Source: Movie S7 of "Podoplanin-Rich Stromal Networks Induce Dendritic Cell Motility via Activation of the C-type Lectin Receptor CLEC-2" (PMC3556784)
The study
The authors ask whether podoplanin, a surface glycoprotein of lymph node fibroblastic reticular cells (FRCs), and its receptor CLEC-2 on dendritic cells (DCs) play a part in how mouse DCs behave and move on stromal cells.

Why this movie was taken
It is a genetic test of the stromal side. Wild-type bone-marrow-derived DCs were seeded at 5 DCs to 1 FRC with FRCs lacking podoplanin (Pdpn−/−) in a 3D collagen/Matrigel gel. The paper describes cultured FRCs as forming large, branched networks in such gels. Other movies show wild-type DCs with wild-type FRCs, and CLEC-2-deficient DCs with wild-type FRCs. Single panel, transmitted light, no fluorescent marker. Frames are 2 min apart; 31 frames, about 1 h. No scale bar in the frames. Cells lie at different depths, so some are out of focus.

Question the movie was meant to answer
How do wild-type DCs behave, in shape and in movement, when cultured with FRCs that lack podoplanin?

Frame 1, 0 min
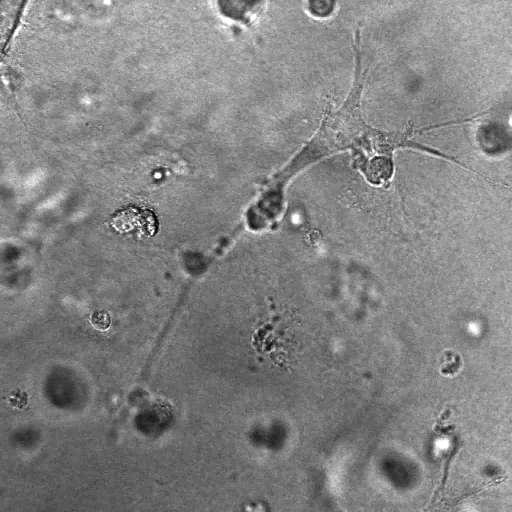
The system is a minimal lymph node stroma: fibroblastic reticular cells (FRCs) form a scaffold in a collagen/Matrigel gel, and dendritic cells (DCs) meet it there. In the node, DCs arriving from tissue crawl along FRC networks toward T cells, guided by chemokines such as CCL21 and by contact. Podoplanin on FRCs can engage CLEC-2 on DCs, a receptor known from platelets to signal through Syk, and such a signal could reorganise DC actin into protrusions. Here the FRCs lack podoplanin while the DCs keep CLEC-2, so the movie asks what shape and movement DCs retain when that contact cue is missing.

At the start, the stroma is already built: a large FRC spreads thin, branched processes through the gel, and a long strand continues toward a cell cluster, so losing podoplanin has not prevented FRC spreading. Several compact cells, probably DCs given their size and number, sit against this scaffold, so contact can evidently occur without podoplanin. They and the free cells nearby are mostly rounded, with no long dendrites resolved, although many lie out of focus. Some granular, ragged bodies may be dying cells. A single frame cannot show whether the round cells are motile, resting or dead.

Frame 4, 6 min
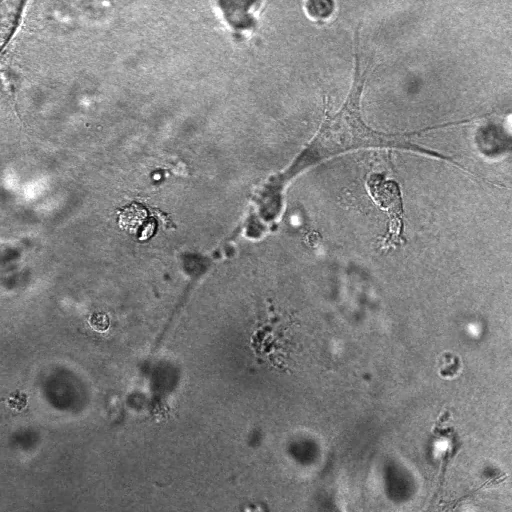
Some DCs turn out to be alive and motile without stromal podoplanin. The probable DC at the large FRC's branch point leaves the FRC body over about 4 min, then stretches into the gel, its rear constricted and lobed and its far end spread into a small ruffled fan. That shape suggests actin pushing at the front while myosin squeezes the body through the matrix, as in the amoeboid crawling known for DCs in 3D gels.

The ragged cell away from the strand puts out stubby protrusions on one side by 2 min, withdraws them and extends on the opposite side by 6 min, with little net travel. It is therefore not dying, as I had suggested it might be, and its polarity seems unstable. Elsewhere, a pair of cells separates, and cells at the strand's end rearrange.

Protrusion thus persists without this ligand, perhaps driven by matrix contact or chemokine. Several round cells and the central granular body stay put; the latter is probably debris.

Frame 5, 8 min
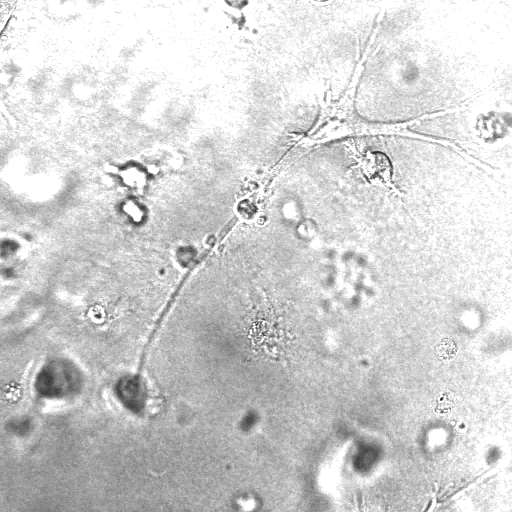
The cells cannot be followed from 6 to 8 min, so a reversal of the DC beside the large FRC cannot be read here. Every cell changes at once while focus, brightness and field position jump, as in no earlier step, so the recording is probably broken here and 8 min may not directly follow 6 min. The DC's excursion into the gel, and the ragged cell's contact with its refractile neighbour, belong to the frames before the break.

Taken alone, this frame shows a DC exploring in two directions on podoplanin-deficient stroma. Its body is round and lies just off the FRC, with several short, spiky protrusions on the FRC-facing side and one thin process pointing into the gel. Actin is probably assembling at opposed ends, with neither yet dominant; whether the stroma attracts this DC needs its later behaviour. The ragged cell sits as a separate body beside its refractile neighbour, with short arms on more than one side, and a compact DC covers the strand's tip.

The FRC network has broadly the same layout on both sides of the break and the central granular body lies in the same place, so the scaffold is the stable part of this system. The FRC strand looks clearer because of focus, not growth.

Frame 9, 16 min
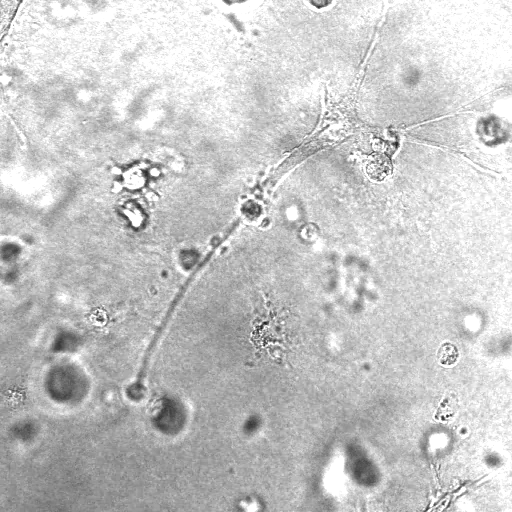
Wild-type DCs crawl and change direction on podoplanin-deficient stroma. At the end of the long strand, one probable DC shifts around the tip until 12 min, then moves off about a cell width by 14 min, trailing a tapered rear that is drawn in by 16 min. The strand keeps its rounded tip, so contact was readily released, probably by rear contraction overcoming weak adhesion. Nearby, what seems to be a single small DC skirts a stationary round cell, flattening against it at 14 min and emerging on its other side by 16 min; identity across the 2-min gaps is uncertain.

The DC beside the large FRC turns toward the stroma. Its thin process into the gel is gone by 12 min, while protrusions on the FRC-facing side reach the FRC by 12–14 min. At 14 min it stretches lobes both ways along the FRC edge, but by 16 min these have given way to a lobed mass at the branch point with a round body behind. This may be one DC pulling itself onto the stroma, or two overlapping cells. Contact therefore does not need podoplanin, while alignment with the FRC is brief and shapes remain short and lobed rather than long and dendritic.

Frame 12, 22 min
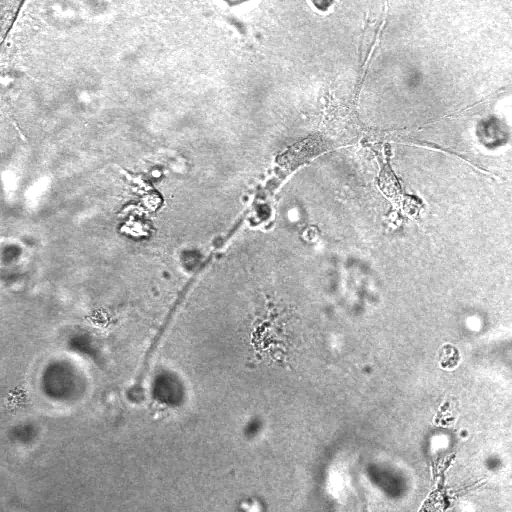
DCs here touch and let go of the podoplanin-deficient stroma, so their motility looks exploratory rather than directed. The DC at the large FRC's branch point turns away from the stroma: its lobes consolidate into one granular body by 18 min, which favours a single cell over my two-cell alternative. It then elongates into the gel, and by 22 min is a spindle with a forked, lobed front and a thin tail still at the FRC. Probably two actin-driven fronts compete while rear adhesion holds, so the cell lengthens without detaching.

At the strand's tip, the DC that had left bends back by 18 min, touches the strand around 20 min and rounds up beside it. The small DC reaches the strand at 20 min but is back near the round cell by 22 min. The ragged cell extends toward its refractile neighbour and overlaps it by 22 min.

A granular body that seems to lie over the large FRC's main body at 20 min is drawn out along its neck at 22 min, perhaps a DC crawling on it, although FRC cytoplasm shifting or a focus change could look similar. On a second FRC at the field's edge, a similar granular mass gathers at the branch junction by 18 min and sends a lobed process up one branch by 20–22 min, again probably a DC on the stroma.

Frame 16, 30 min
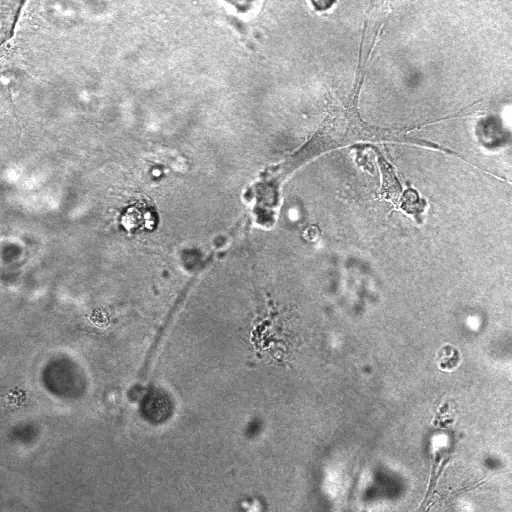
Wild-type DCs can travel along podoplanin-deficient FRCs as well as touch them. The granular body on the large FRC's neck slides about one and a half DC widths toward the cell cluster between 22 and 26 min and compacts there, leaving smooth FRC membrane behind; this favours my crawling-DC reading over FRC cytoplasm or focus. Actomyosin flow coupled to other adhesions, or squeezing along the FRC surface, could drive this without podoplanin. On the second FRC, the granular process that had climbed a branch draws back from 24 min, and by 28 min both branch and junction are smooth, so that probable DC has left the visible part of the FRC.

Polarity remains short-lived. The branch-point DC extends a thin second front at 24 min, then loses it as the other becomes a round body by 26 min, the stalk to the FRC persisting. By 30 min small spikes return, and a lobed mass lies beside the FRC, either its re-expanded rear or another cell. The ragged cell throws out several stubby arms by 26 min and is round by 30 min.

The small DC skirts the round cell and is lost after 26 min; the strand-tip DC drifts away, then regains contact.

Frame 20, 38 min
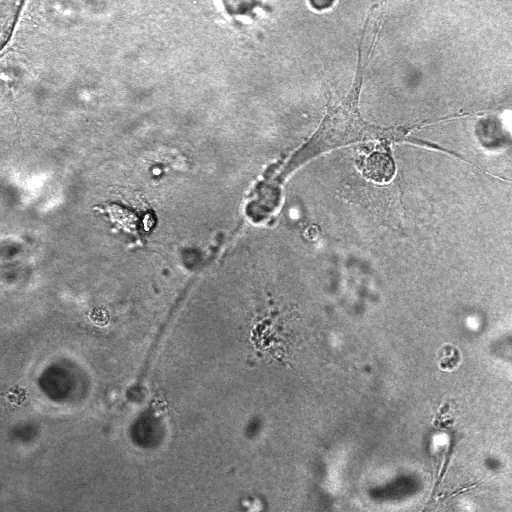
Stromal contact still captures DCs without podoplanin, but here the captured cell rounds up rather than spreading along the FRC. The branch-point DC gives up its front in the gel and draws its body back along the stalk by 32 min, probably by myosin contraction toward the adhesion it had kept on the FRC. The lobed mass merges into this body, so it was most likely the cell's re-expanded rear. A lobed arm reaches along the FRC at 34 min but is withdrawn, leaving a round cell with small blebs or spikes against the stroma by 38 min.

The strand-tip DC ruffles across the tip at 32 min, then shifts beyond it and slows. The granular fragment left uncovered beside the tip has stayed in that spot since 8 min, so it is probably a fixed remnant that the DC passes over, not part of the moving cell. Another DC enters at 34 min and overlaps the stationary round cell by 38 min; it may be the small DC lost earlier. The ragged cell extends arms at 32 min, shortens them, then extends again. The DC on the FRC neck reshapes but barely advances, so protrusion and travel remain separable.

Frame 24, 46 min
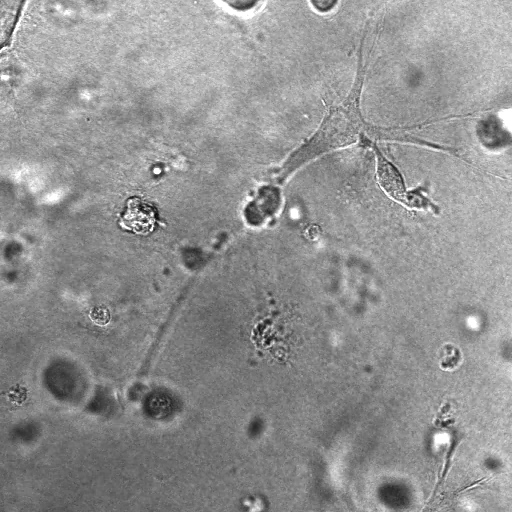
The branch-point DC breaks symmetry again, so its rounding against the FRC was a pause rather than stable capture. It tapers into the gel by 40 min, lengthens quickly through 44 min, and by 46 min is a spindle with a narrow waist, a fingered, ruffled front and a thin tail still fixed to the FRC. Front actin growth is probably outpacing rear release, since the tail adhesion holds without podoplanin. This front points much as earlier ones did, perhaps along a permissive path in the gel.

The strand-tip DC returns by 42 min and stays rounded against the tip. Another DC emerges from behind the stationary round cell at 44 min and deforms toward the same tip. The neck DC draws in its trailing lobes without advancing.

The ragged cell retracts its arms by 42 min, then shifts over its refractile neighbour, which is no longer distinct; it may have covered or engulfed it, but transmitted light cannot decide.

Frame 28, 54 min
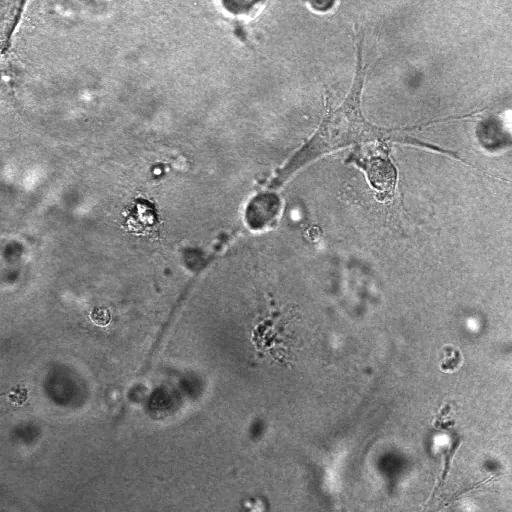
The branch-point DC fails to convert another extension into migration: its ruffled front collapses by 48 min, and its body shortens stepwise back to the FRC. Loss of front actin followed by myosin contraction toward the retained stromal adhesion would explain this. By 54 min it is compact with broad FRC contact, a new lobed protrusion directed along the stroma and small blebs at its former front, so polarity has turned again.

The small DC behaves differently: it reaches the strand's tip by 50 min, stretches across it to the resident DC at 52 min and lies beyond by 54 min. If identity holds, stromal contact neither stops this DC nor commits it to follow the strand.

The ragged cell sends a thin process toward the strand at 52 min, then withdraws it. A round outline at 48 min suggests that its neighbour persisted, overlapped or internalised. The neck DC smooths into an oval without advancing.

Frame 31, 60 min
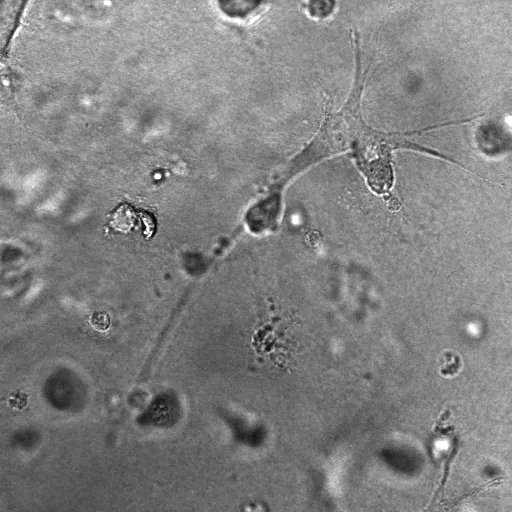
Wild-type DCs still polarise and travel without stromal podoplanin, but they don't keep to the FRC scaffold. The small DC leaves the strand's tip in its most persistent run so far: it is comma-shaped with a drawn-out rear by 56 min, then crosses about two cell lengths to overlap a stationary compact body by 60 min. Rear contraction behind a stable front probably drives this. The strand-tip DC moves over the tip at 58 min, then shifts back, tapering toward it.

The branch-point DC sends a thin, fork-tipped process into the gel at 56 min and a second at 58 min, but retracts both to a blebbed bud by 60 min, its FRC contact intact. The neck DC tapers toward the FRC body without clear travel. The ragged cell's refractile neighbour is distinct again at 58 min and a crescent beside it by 60 min, so overlap now seems likelier than engulfment.

This frame closely matches the one labelled 0 min in focus and brightness and in the branch-point, strand-tip, neck and ragged cells, with the small DC just ahead on the same course. The frames labelled 0–6 min therefore probably follow this one, and recording probably began at 8 min. If so, the small DC's run goes on and the branch-point DC's next excursion into the gel is the one seen at 4–6 min. DC protrusions here are mostly short-lived and only occasionally turned into sustained travel.

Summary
Fibroblastic reticular cells (FRCs) form a branched scaffold that DCs can contact and crawl on. DC travel requires a front that lasts, and adhesions and a rear that release. Here the scaffold lacks podoplanin, yet it is spread throughout and keeps its layout. The frames labelled 0–6 min match the end of the file and break sharply from 8 min, so the likely true order is 8–60 min, then 0–6 min.

Read in that order, the probable DC at the large FRC's branch point reaches the FRC by 12–14 min and stretches into the gel around 22–30 min. It rounds against the FRC by 38 min, becomes a tethered spindle at 46 min, and is compact again at 54–60 min. In the last frames, labelled 4–6 min, its body moves off the FRC edge and extends into the gel once more. The apparent reversal at 8 min is only the break.

The strand-tip DC also leaves and returns. A granular body, probably a DC, slides along the large FRC's neck at 22–26 min and then barely advances; another shows briefly on a second FRC at 18–26 min. One small DC goes farthest: from 46 min it passes the strand's tip and, counting the frames labelled 0–4 min, covers about seven cell widths in roughly 20 min, mostly away from the FRC.

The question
On podoplanin-deficient FRCs, wild-type DCs stay motile and keep making contact, but they are mostly round, lobed or briefly spindle-shaped. Their protrusions usually collapse within minutes, fronts often turn, and I saw no DC stay spread along the network. Movement is mostly local and exploratory, with one sustained run through the gel and one short slide along an FRC.

The movie answers descriptively, so only partly. Frames at 14, 22, 38, 46 and 60 min show the branch-point DC's cycle best. Few cells are in focus, identities rest on shape, and there is no control within this movie. In the companion movie labelled wild-type DCs, many DCs lie elongated along an FRC strand and slide along it; in the one labelled CLEC-2-knockout DCs, they mostly cluster, rounded, against the FRC. The authors' review reports that deleting or knocking down podoplanin impeded DC motility along FRC networks, and that podoplanin–CLEC-2 binding is enough to induce protrusions (PMC3439854). The behaviour here fits podoplanin helping DCs to stay spread on and follow the stroma, but one field cannot prove it.

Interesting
1. The branch-point DC repeatedly extends in a similar direction (22–30, 42–46 and 56–58 min, then the frames labelled 4–6 min). A permissive gel path, or bursts of actin growth followed by contraction, could explain this. I am fairly sure of the repetition, but not of any rhythm. Faster imaging with actin and myosin reporters, labelled matrix and ROCK inhibition would test it.

2. This DC keeps a thin attachment to the FRC while its front advances, so another adhesion, perhaps integrin-based, may hold its rear without podoplanin. The tether is clear at 46 min; its molecules are a guess. Differential membrane labels and integrin blockade would test it.

3. The ragged cell meets its refractile neighbour around 22 min and stays with it. The neighbour becomes indistinct at 46 min but is separate again at 58–60 min and in the frames labelled 0–6 min. This could be overlap, or sampling of a dying cell without lasting uptake; I favour overlap with moderate confidence. A death dye, a DC marker and confocal sections would decide.

